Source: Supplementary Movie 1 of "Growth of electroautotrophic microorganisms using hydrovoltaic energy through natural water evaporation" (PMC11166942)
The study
The authors place biofilms of the bacterium Rhodopseudomonas palustris between two porous titanium mesh electrodes over a mineral medium, let water evaporate through them, and test whether the electricity this generates can serve the cells as an energy source. The biofilms are kept in the dark, without oxygen, at 30 °C, under 20% CO2 and 80% N2, with nitrate in the medium. Sealed, non-evaporating biofilms are the control.

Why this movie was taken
It belongs to the checks on the condition of the cells at the end of the experiment. It shows R. palustris cells from the evaporation condition after 50 days. There is one panel, with black bars at the sides, and no control alongside. The image looks like colour transmitted-light microscopy, but the text does not state the imaging method; no fluorescent marker or stain is mentioned for this movie, so the meaning of the colours is not given. Scale bar 10 µm. No clock is printed and the frame interval is not stated; many frames are repeats.

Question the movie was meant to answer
What is the condition of the cells after 50 days, and do they move or not?

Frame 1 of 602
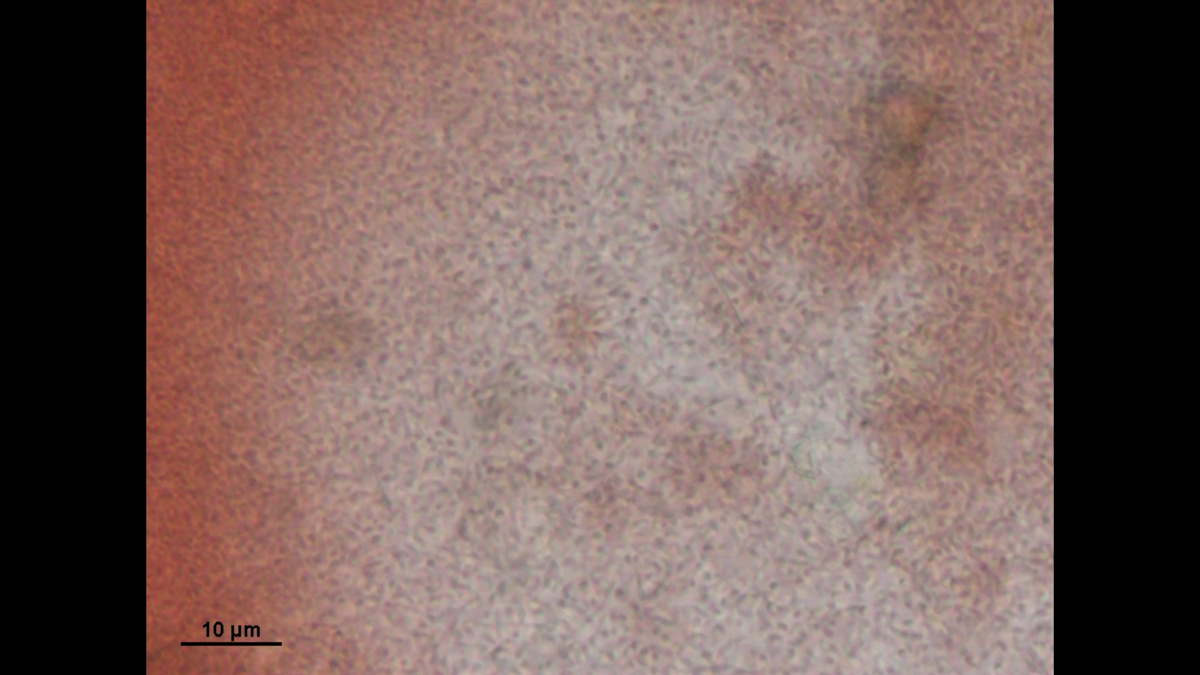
The system is a community of *Rhodopseudomonas palustris*, a metabolically flexible purple bacterium that was kept for 50 days in the dark without oxygen. Here its usual energy source, light, is absent, and the experiment asks whether electricity from water evaporating through the biofilm can replace it. Such current probably arises as water drags ions through the charged, porous matrix of cells and polymer. In other work, this species takes up electrons from solid electrodes and fixes CO2 through the Calvin cycle, but mainly when illuminated, with much weaker uptake in the dark (PMC6430793); in this setup nitrate could serve as electron acceptor.

The cells are still abundant and mostly discrete, packed as short rods about 1–2 µm long, with dots that are probably rods seen end-on or small daughter cells, since this species divides by budding. They are unevenly distributed: dense, strongly tinted masses, probably thick or pigment-rich biofilm, grade into thinner areas where single cells resolve. One small cluster has rods seemingly radiating from a centre, perhaps a rosette.

Intact outlines argue against wholesale lysis but do not prove viability. Young *R. palustris* cells swim with a polar flagellum, which needs an energized membrane, so directed movement would be evidence of life. A single frame cannot show it; later frames must separate swimming from Brownian jiggling or flow.

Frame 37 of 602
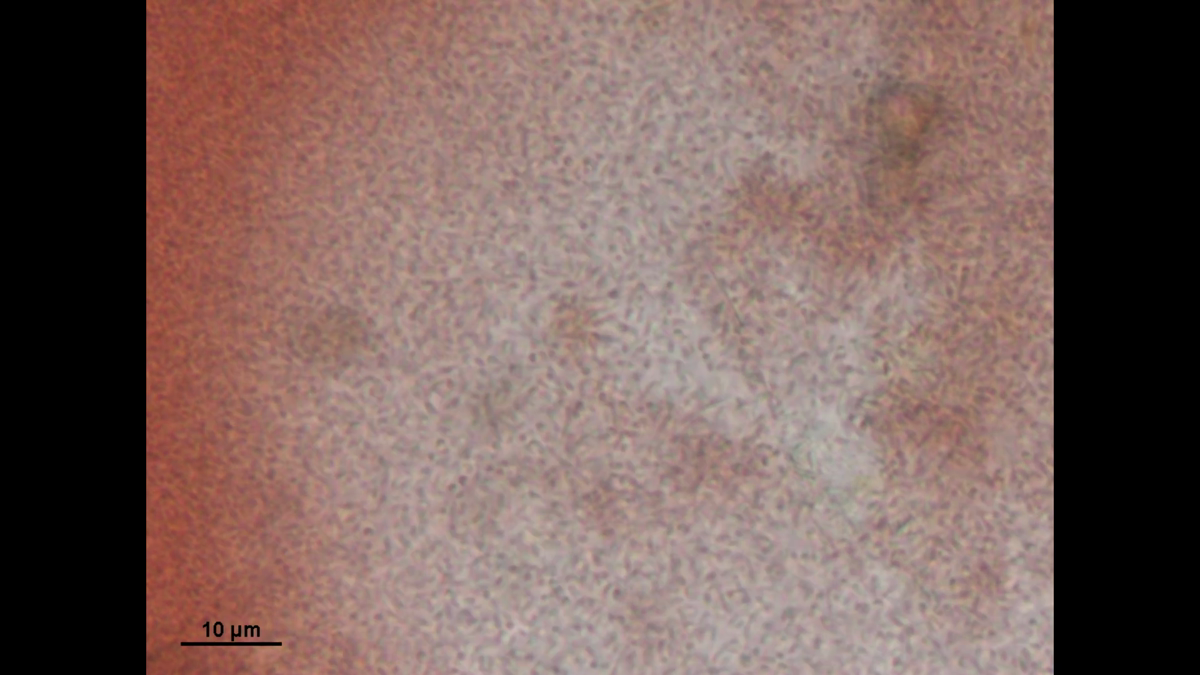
The community is behaving as two populations: loose cells that keep changing place and orientation, and attached cells that stay exactly where they are. Between one new image and the next a loose rod moves only about 0.3–0.4 µm, so an isolated one can be followed for a few images, but within about five images the local arrangement is almost wholly replaced. In the tinted clumps and the thick margin, by contrast, the same individual rods keep their positions. That rules out drift of the whole specimen and shows that the free cells are not locked in a rigid matrix, while many others are.

The radial cluster keeps its centre and outward-pointing rods, which supports the rosette reading. In other work, *R. palustris* and its relatives stick by one pole through a unipolar polysaccharide adhesin (PMC12727192), which probably holds this cluster together. The blurred, darker bodies stay in place; their small changes of outline are probably free cells passing over them.

Flagellar swimming could contribute to the reshuffling and would imply an energized membrane. However, rods this small also diffuse by thermal motion, the frame interval is unknown, and the steps followed do not persist in direction. Motility is therefore plausible but not yet demonstrated.

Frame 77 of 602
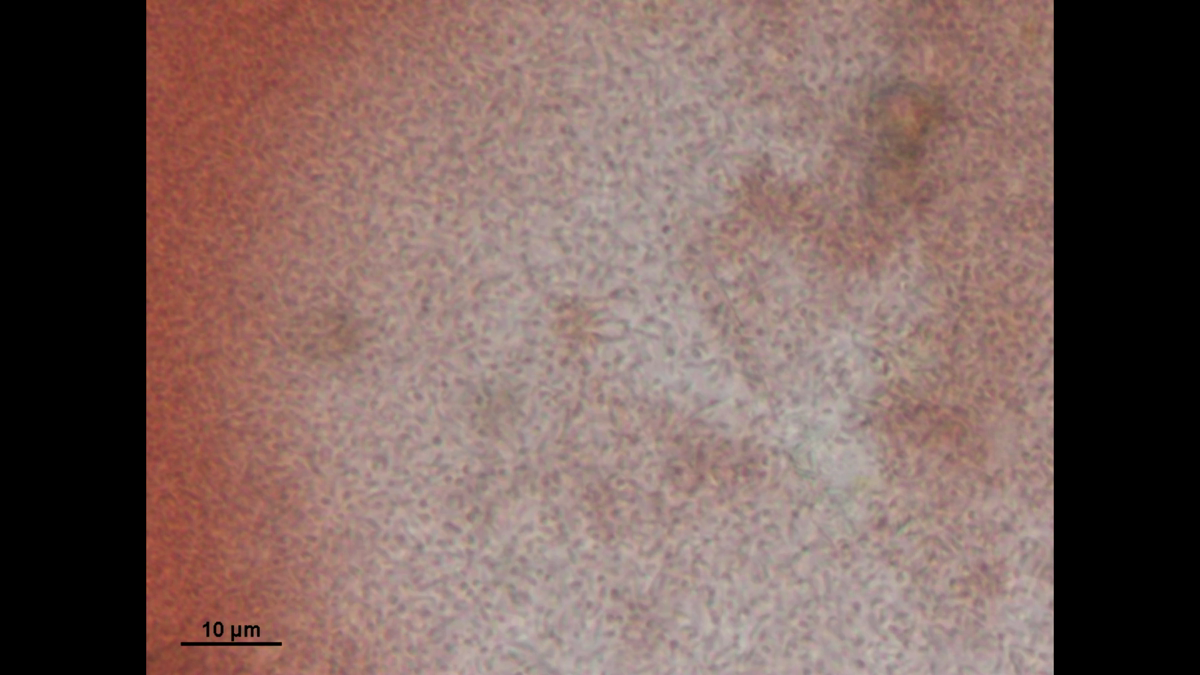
The same division persists: free cells keep rearranging while the clumps stay anchored. The loose rods step about 0.3–0.4 µm from image to image, and each step is unrelated in direction to the one before, as in thermal jostling or in swimming that turns within a single interval. Beneath this, the free cells beside the thick margin share a slow drift along its edge, about 0.06 µm per image, probably liquid creeping past the attached cells. The drift is too small to cause the mixing, and neither movement shows that the cells have an energized membrane. The pace does not slow.

The radial cluster adds a detail: its core stays put while the arrangement at its edge changes, and it now has thin arms reaching several micrometres into the clearer area beside it. That is too fast and too far for growth. More likely, rods held by one pole are pivoting, or passing free cells have lined up end to end with them. The tinted masses keep their borders, so the clumps are not visibly dispersing.

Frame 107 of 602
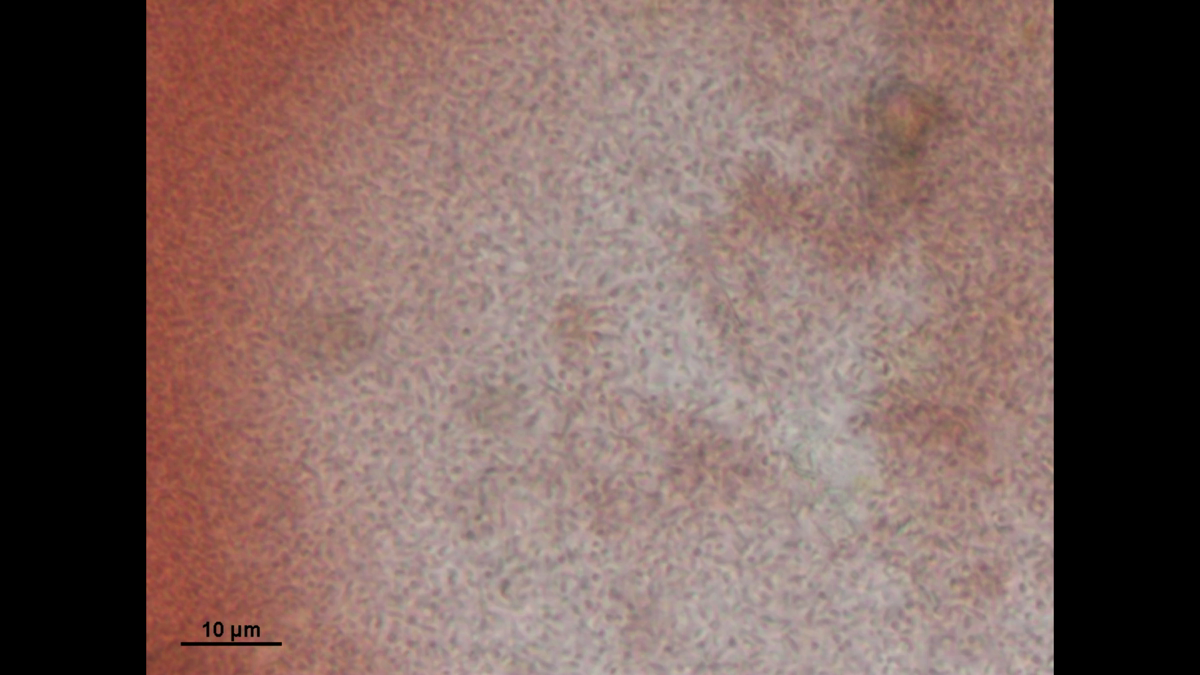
The radial cluster has lost its long arms but kept its short fringe, which helps separate attached cells from visitors. The arms are gone by the next new image, while rods a few micrometres long keep projecting from the same core, mostly toward the clearer area, the uppermost ending in a dark spot that is probably a second attached cell seen end-on. The arms were therefore probably passing free cells briefly lined up with the fringe, rather than pivoting attached rods. The persistent rods fit cells held by one pole, although the adhesin itself is not visible. Their tips still vary slightly, as expected for tethered cells being jostled or turning over their own flagella.

Around the cluster, the loose rods keep exchanging places and orientations at an unchanged pace, with only a slow common drift of those near the thick margin, and the tinted clumps keep their borders. The free population therefore remains suspended rather than settling onto the clumps over this interval. Thermal motion alone could still account for this mixing, so swimming, and with it an energized membrane, remains unproven.

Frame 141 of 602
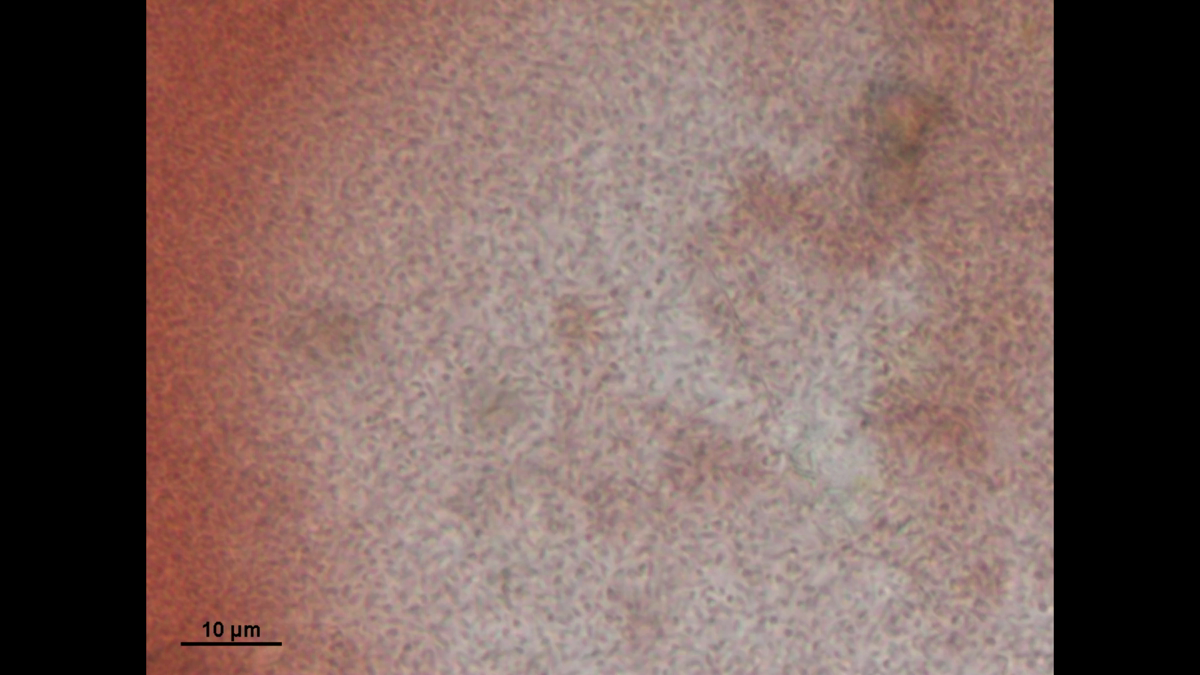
The community holds the same state: suspended cells keep mixing while the clumps stay anchored. The loose rods between the clumps take up a new arrangement with each new image, at the same pace as before, and their steps carry no memory of direction apart from the slow drift along the thick margin. The mixing therefore does not fade over this interval, but thermal motion does not fade either, so its persistence is not evidence of an energized membrane.

The small cluster keeps its core and fringe throughout, strengthening the case for lasting attachment. Its rods, however, lie nearly parallel and project mainly toward the clearer area, so "rosette" was probably too specific: a one-sided tuft of cells held at one end fits better. A polar adhesin could produce this, as could matrix gripping the buried ends of the rods.

The blurred bodies nearby vary in sharpness and outline but stay in place, probably because free cells in focus keep passing over them. No clump visibly sheds cells or breaks up.

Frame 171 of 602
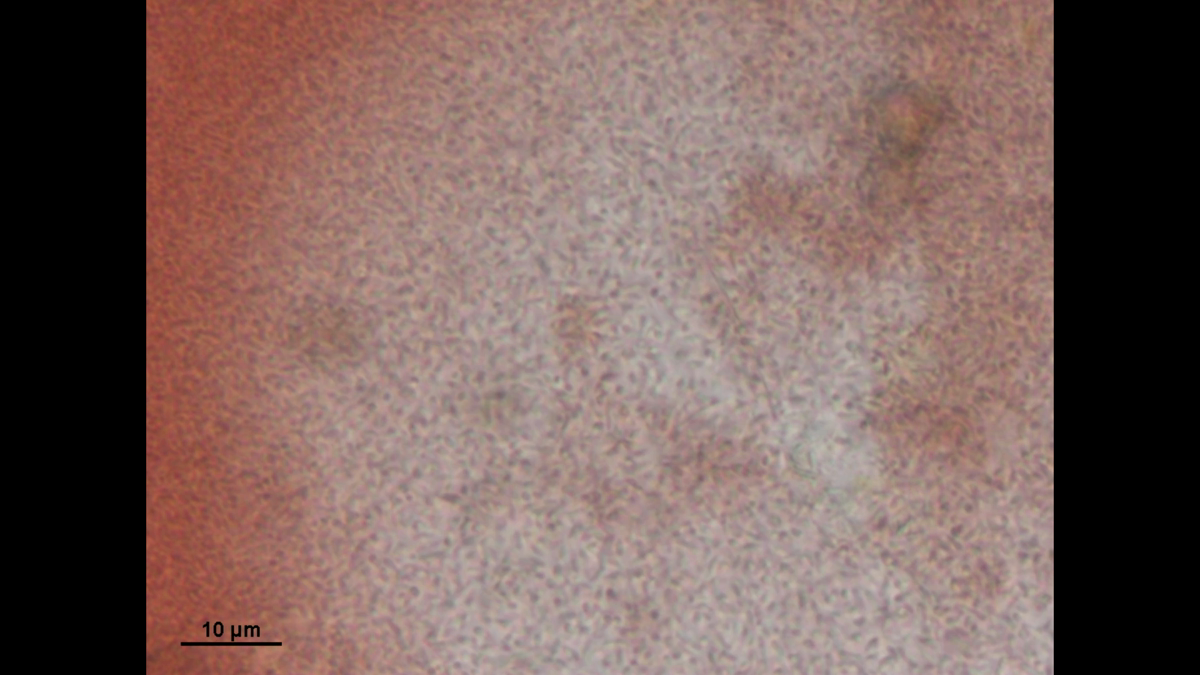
The community is still mixed but not dispersing: suspended cells exchange places while attached cells hold. A new image comes only about every fifth frame, so neighbouring frames that match cell for cell are repeats rather than pauses by the cells. Between new images the loose rods move about 0.3–0.4 µm in directions unrelated to their previous steps, with a slow drift along the thick margin underneath.

The tuft keeps its core and its nearly parallel rods, and only the tips vary, as expected for cells gripped at one end. The blurred body nearest to it becomes paler and loses its dark central streak, while the tuft and the clumps stay equally distinct, so the focus did not change. Brightness wanders by as much in nearby areas that hold only free cells, so the change is probably a different set of rods lying over a fixed, out-of-focus body, not loss of its cells.

Neither behaviour requires flagella, so an energized membrane remains unproven.

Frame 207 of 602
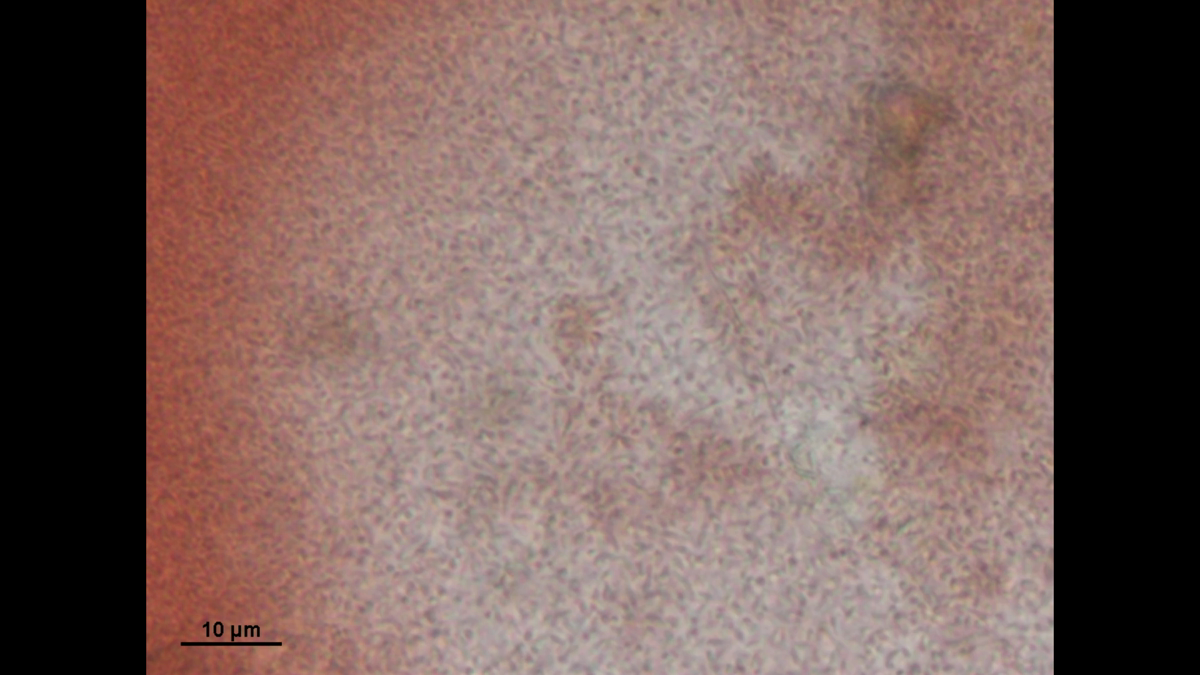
The attached cells show that their arrangement is not unique to the tuft: the edge of the tinted clump below the large dark body also bears short rods pointing outward, and the same individual rods stay there through the whole interval. Inside the clump, too, single rods keep position and angle from one new image to the next, so these cells are locked in place, probably by matrix. Outward-pointing rods at two sites suit cells held by one end, probably by polar adhesin or matrix. The fringe looks clearer at some moments, probably when fewer free rods lie over it, because the clump and the dark body are equally distinct throughout. The tuft keeps its core and near-parallel fringe.

The blurred body nearest the tuft fades, darkens and fades again, which argues against loss of cells and fits free cells crossing over it.

The suspended rods keep rearranging with steps unrelated in direction, apart from the slow drift beside the margin, while the clump borders hold. Such mixing still cannot distinguish swimming from thermal motion.

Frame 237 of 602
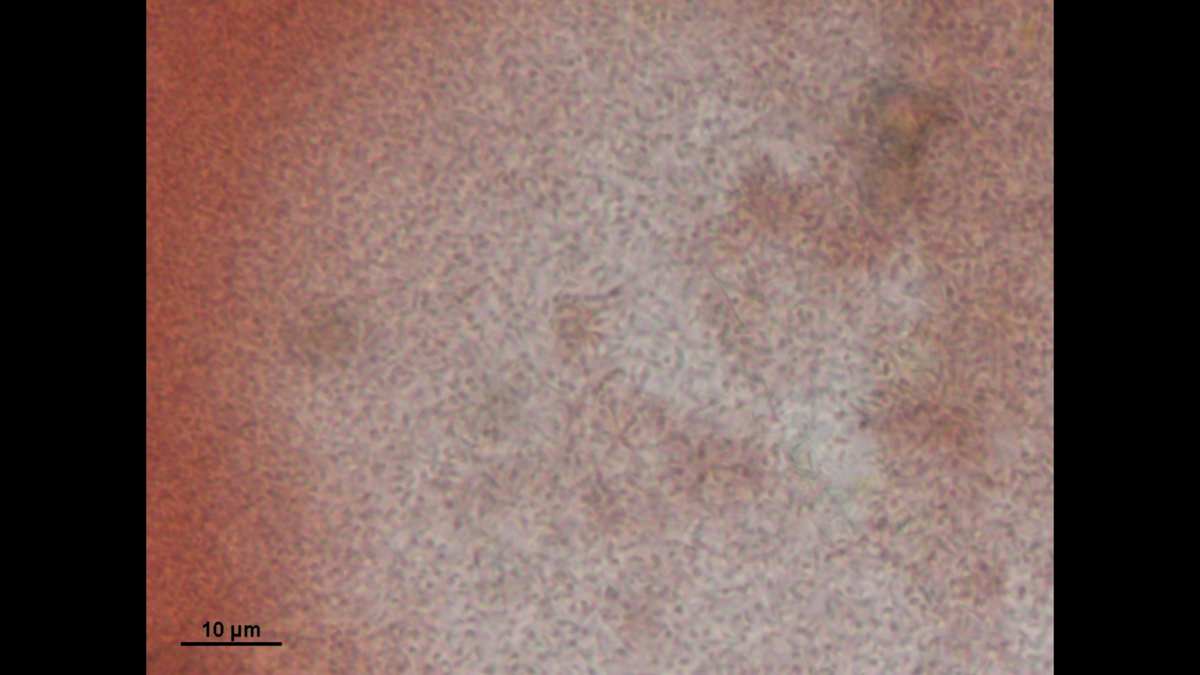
The attached cells hold their places while the loose rods keep mixing. The tuft's core and near-parallel fringe persist, and its uppermost rod stands out: together with the dark spot at its tip it reaches about 3 µm toward the clearer area and stays on the same line throughout. It is therefore a standing part of the tuft, probably two attached cells in a row or one long cell, with the tip cell seen nearly end-on. When a thin line briefly extends past the spot, the tip cell has probably swung down into the plane, although a free rod lining up with it would look the same.

Just below the tuft, a few rods seem to meet at one point and stay there while neighbouring cells reshuffle. They are attached too, perhaps a small rosette joined at the poles, or rods held separately and crossing at different depths.

The free rods step at random at an unchanged pace, with only the slow drift beside the margin. Their mixing shows they remain suspended, but still cannot tell flagellar swimming from thermal motion.

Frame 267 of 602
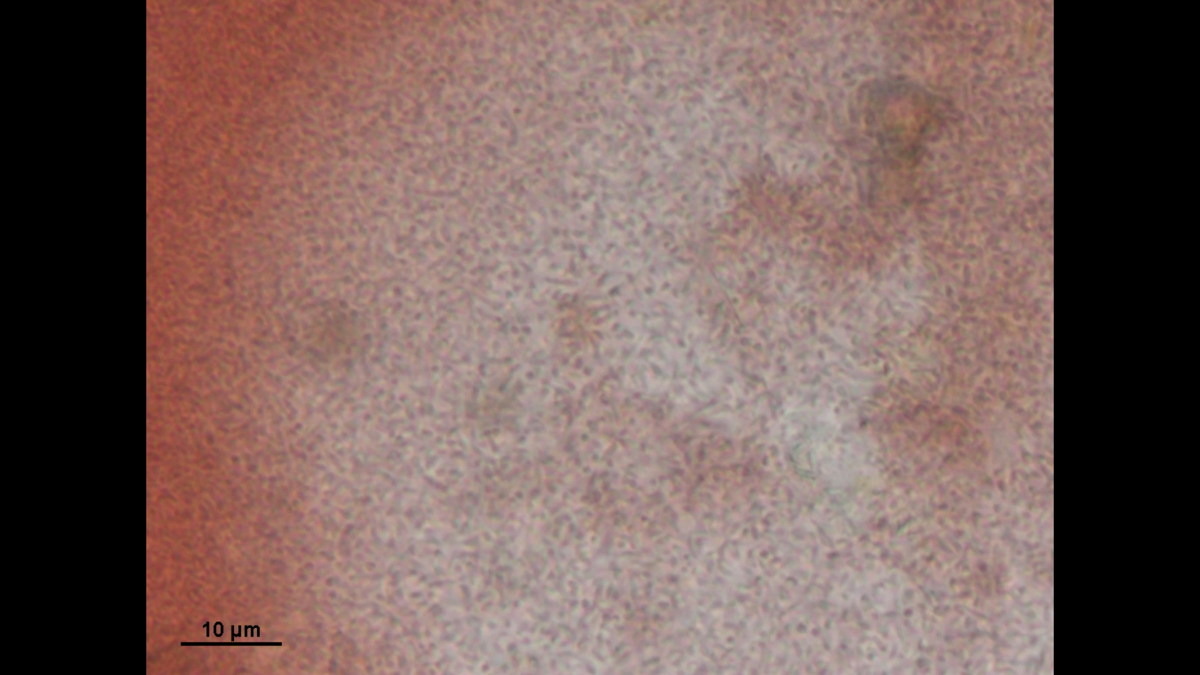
The tuft stays anchored while the loose rods around it keep mixing. Its uppermost rod and the dark spot at the tip are still in line at the end, although the rod is fainter. It is therefore still held, and either tilts a little or is partly covered by passing cells.

Just below the tuft, the group of rods that seemed to meet at one point becomes harder to make out toward the end as free cells crowd around it, but the rods keep their places, shifting together by only about 0.1 µm toward the clearer area. Lasting through that reshuffling makes a chance crossing of free cells unlikely and favours attached cells, perhaps a small rosette joined at the poles by the unipolar adhesin. The small joint shift suits a flexible tether.

The free rods keep stepping at random, with a slow drift of those beside the margin, so swimming remains unproven.

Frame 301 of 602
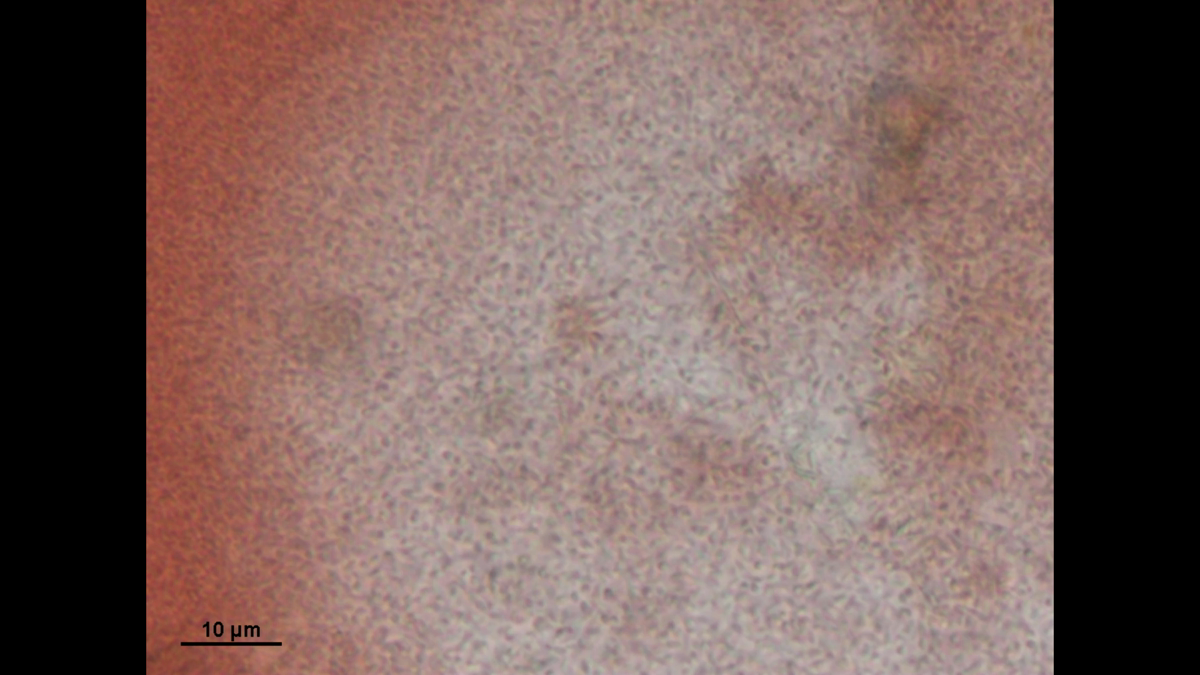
The community keeps the same division of behaviour: attached cells hold while suspended rods go on mixing. The tuft retains its core and near-parallel fringe throughout, with only the tips changing. Just below it, the small group of rods keeps its positions as well, easier or harder to see as free cells cross it. Tuft and group both move by about a tenth of a micrometre relative to the clumps, which stay still, so they are held, but less stiffly than the cells in the thick clumps.

The blurred bodies appear to change independently, one paler, another rounder. The clumps and the large dark body stay equally sharp, and the bodies' brightness varies no more than that of areas with only free cells. Passing cells are therefore enough to explain it, and no aggregate need be tilting or rearranging.

The free rods keep their pace, and their steps show no persistence of direction beyond the slow drift beside the margin. They remain mobile, but swimming powered by an energized membrane is still not separable from thermal motion.

